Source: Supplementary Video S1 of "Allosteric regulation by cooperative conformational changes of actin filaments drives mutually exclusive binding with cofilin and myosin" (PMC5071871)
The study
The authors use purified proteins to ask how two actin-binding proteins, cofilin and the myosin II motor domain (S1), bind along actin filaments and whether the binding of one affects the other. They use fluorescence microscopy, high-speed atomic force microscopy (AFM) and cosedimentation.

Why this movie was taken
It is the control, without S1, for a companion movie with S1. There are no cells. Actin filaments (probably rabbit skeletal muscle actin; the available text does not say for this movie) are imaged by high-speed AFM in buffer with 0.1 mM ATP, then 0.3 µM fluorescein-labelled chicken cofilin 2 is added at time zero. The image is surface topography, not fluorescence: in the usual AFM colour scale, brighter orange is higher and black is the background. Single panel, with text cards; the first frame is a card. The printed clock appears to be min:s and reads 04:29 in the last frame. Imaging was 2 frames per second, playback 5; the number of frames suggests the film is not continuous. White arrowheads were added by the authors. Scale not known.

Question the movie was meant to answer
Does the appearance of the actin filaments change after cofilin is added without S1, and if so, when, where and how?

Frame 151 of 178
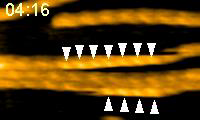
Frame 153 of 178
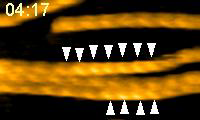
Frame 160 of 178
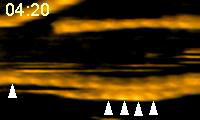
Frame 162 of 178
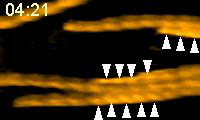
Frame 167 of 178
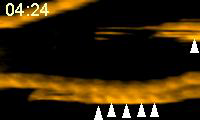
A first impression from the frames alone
The stalled cluster gains its fifth crossover as its own filament gains a free end on that side. Seen: the cluster holds four crossovers from about 03:55 to 04:20. The fifth closes and is marked at 04:21, on the side where the filament has just shown a free end and parted from its neighbour. Established: cofilin overtwists actin, so a filament held on both sides must store that twist. Inference: packing and surface contacts may clamp rotation and stall the cluster, and release of one end may let the twist relax so a further crossover converts. The notes explain stepwise growth by cooperative binding alone. This is one coincidence, and the earlier step at 03:54-03:55 had no seen end on the same filament.

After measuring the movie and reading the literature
Filament end appears, then cofilin patch grows
In one event, an actin filament showed a free end, its bare tail then appeared to turn by roughly 70 degrees, and its cofilin patch grew by one half-turn of helix within about a second, but four other growth steps in the film had no such trigger, so release of twist is not shown to be the cause.

The test that would show cause, cutting beside a stalled cluster or comparing held with free filaments, cannot be run on this film, and the count available speaks against a general rule: of five one-crossover growth steps, only one follows a newly seen end.

Cofilin overtwists actin, so a filament's crossovers act as a dial: if a stretch is overtwisted, crossovers beyond it shift, provided that part can turn. I followed the outer filament of the lower band along its ridge with arrowheads masked.

The observation holds. Four tall crossovers stay put from frame 112 to 160, and the bare crossovers to their left are still for 22 frames (slope 0.015 +/- 0.029 px per frame). In frame 160 the filament has parted from its neighbour with its tip inside the field; until 159 the band at the field edge was thick enough to hold it. In 161 the tail pattern has jumped right. In 162 the fifth half helix is as short as those in the cluster (14 px, about 24 nm, against 18-19 px) and its height is rising; by 163-164 it reaches three quarters of cluster height. The tail moved 7-8 px with its own spacing unchanged, while the neighbour stayed fixed and the far right hardly moved. I infer a turn of about 70 degrees.

The cause is not shown. At the earlier step on the same filament the tail also shifted, slowly, with no end in view. The middle filament went from six to seven with no new end and no shift on its left. In the top bundle, a step came some 19 s after free ends were visible there, and another without a new one. The wait before each step on the main cluster was similar. For a link stand the abrupt turn and its timing, a rough 4% coincidence that was picked afterwards. The upper filament broke in the same frames, so a shared disturbance, including by the tip, is open. The companion movie offers no test.

The source paper does not describe the event; its AFM stills stop at 03:58, and its fluorescence figures cannot resolve it. The nearest paper, PMC11296705, already reports by high-speed AFM that hindering rotation suppresses cluster expansion, and PMC4337605 reports pitch shortening before height. What remains is a single cluster followed through the appearance of an end, with the turn of its tail measured: a new case of a known kind, n = 1.

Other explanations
1. Ordinary stochastic growth that coincided with the end, about 45%. For: 4 of 5 steps without the trigger; similar waits; pitch before height is the published normal course (PMC4337605). Against: after an 11 s plateau the tail jumped about 4.6 px in the frame after the end; a step within two frames of the end has a rough, post hoc chance of 2/53, about 4%, before allowing for the choice of event.
2. Common cause, about 15%. The tip or loss of neighbours disturbed the site: in frames 160-161 the upper seven-crossover filament also broke and moved. Against: the fifth site stayed beside its neighbour, and its outer face was bare from about frame 123.
3. Reverse: twist from the cluster helped make the break, about 5%. A tall patch lay at x = 0-5 along the outer edge in frames 144-159 (about 410 against 370-380 for bare), so a break near a cofilin boundary is possible. Against: the new crossover came after the end.
4. Artefact, under 5%. Against: fixed neighbour crossovers, arrowhead pixels masked, height scaled within frame.

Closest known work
Nearest: PMC11296705 (eLife 2024, opened by keyword). High-speed AFM; stronger attachment to a more positively charged lipid hinders torsional motion and suppresses cofilin binding and cluster expansion. Same principle. Left as new: one cluster followed before and after a free end appears, with the tail's turn read from its crossovers (n = 1).
PMC4337605 (eLife 2015, opened): pitch shortens before the crossover rises; growth goes to the pointed-end side; resistance of the lipid to rotation is raised as a possible cause of untwisting on the barbed side. Same order; no free-end link in the passages read.
PMC10949937 (J Cell Biol 2024, opened): clusters grow more slowly in fascin bundles, attributed to fascin density; fixing twist abolishes inter-filament cooperative initiation and speeds fragmentation. It cites Wioland 2019b on twist-constrained filaments, which my search did not find.
PMC7961102 (abstract opening only): severing at cofilin boundaries.

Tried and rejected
Closure before the end: rejected. Scanner drift: rejected by the neighbour's fixed crossovers. Fifth crossover made by arrowheads: rejected with those pixels masked and heights scaled. A complete rotational clamp while bundled: rejected, the tail phase crept about 8 px over frames 58-112 with the neighbour nearly still. A new end as a general trigger: rejected on the count, 1 of 5. Tail shift with every step: not seen on the left of the 6-to-7 step, though that step grew rightward and the gap there was not resolved before it. Per-frame relative heights in a check were too noisy before the event; block averages used. Phases before frame 117 and after 138 use different windows, so the 3 px difference between them is not interpreted. Growth rates on held and free filaments could not be compared: too few clusters, and ends outside the field are unknown.

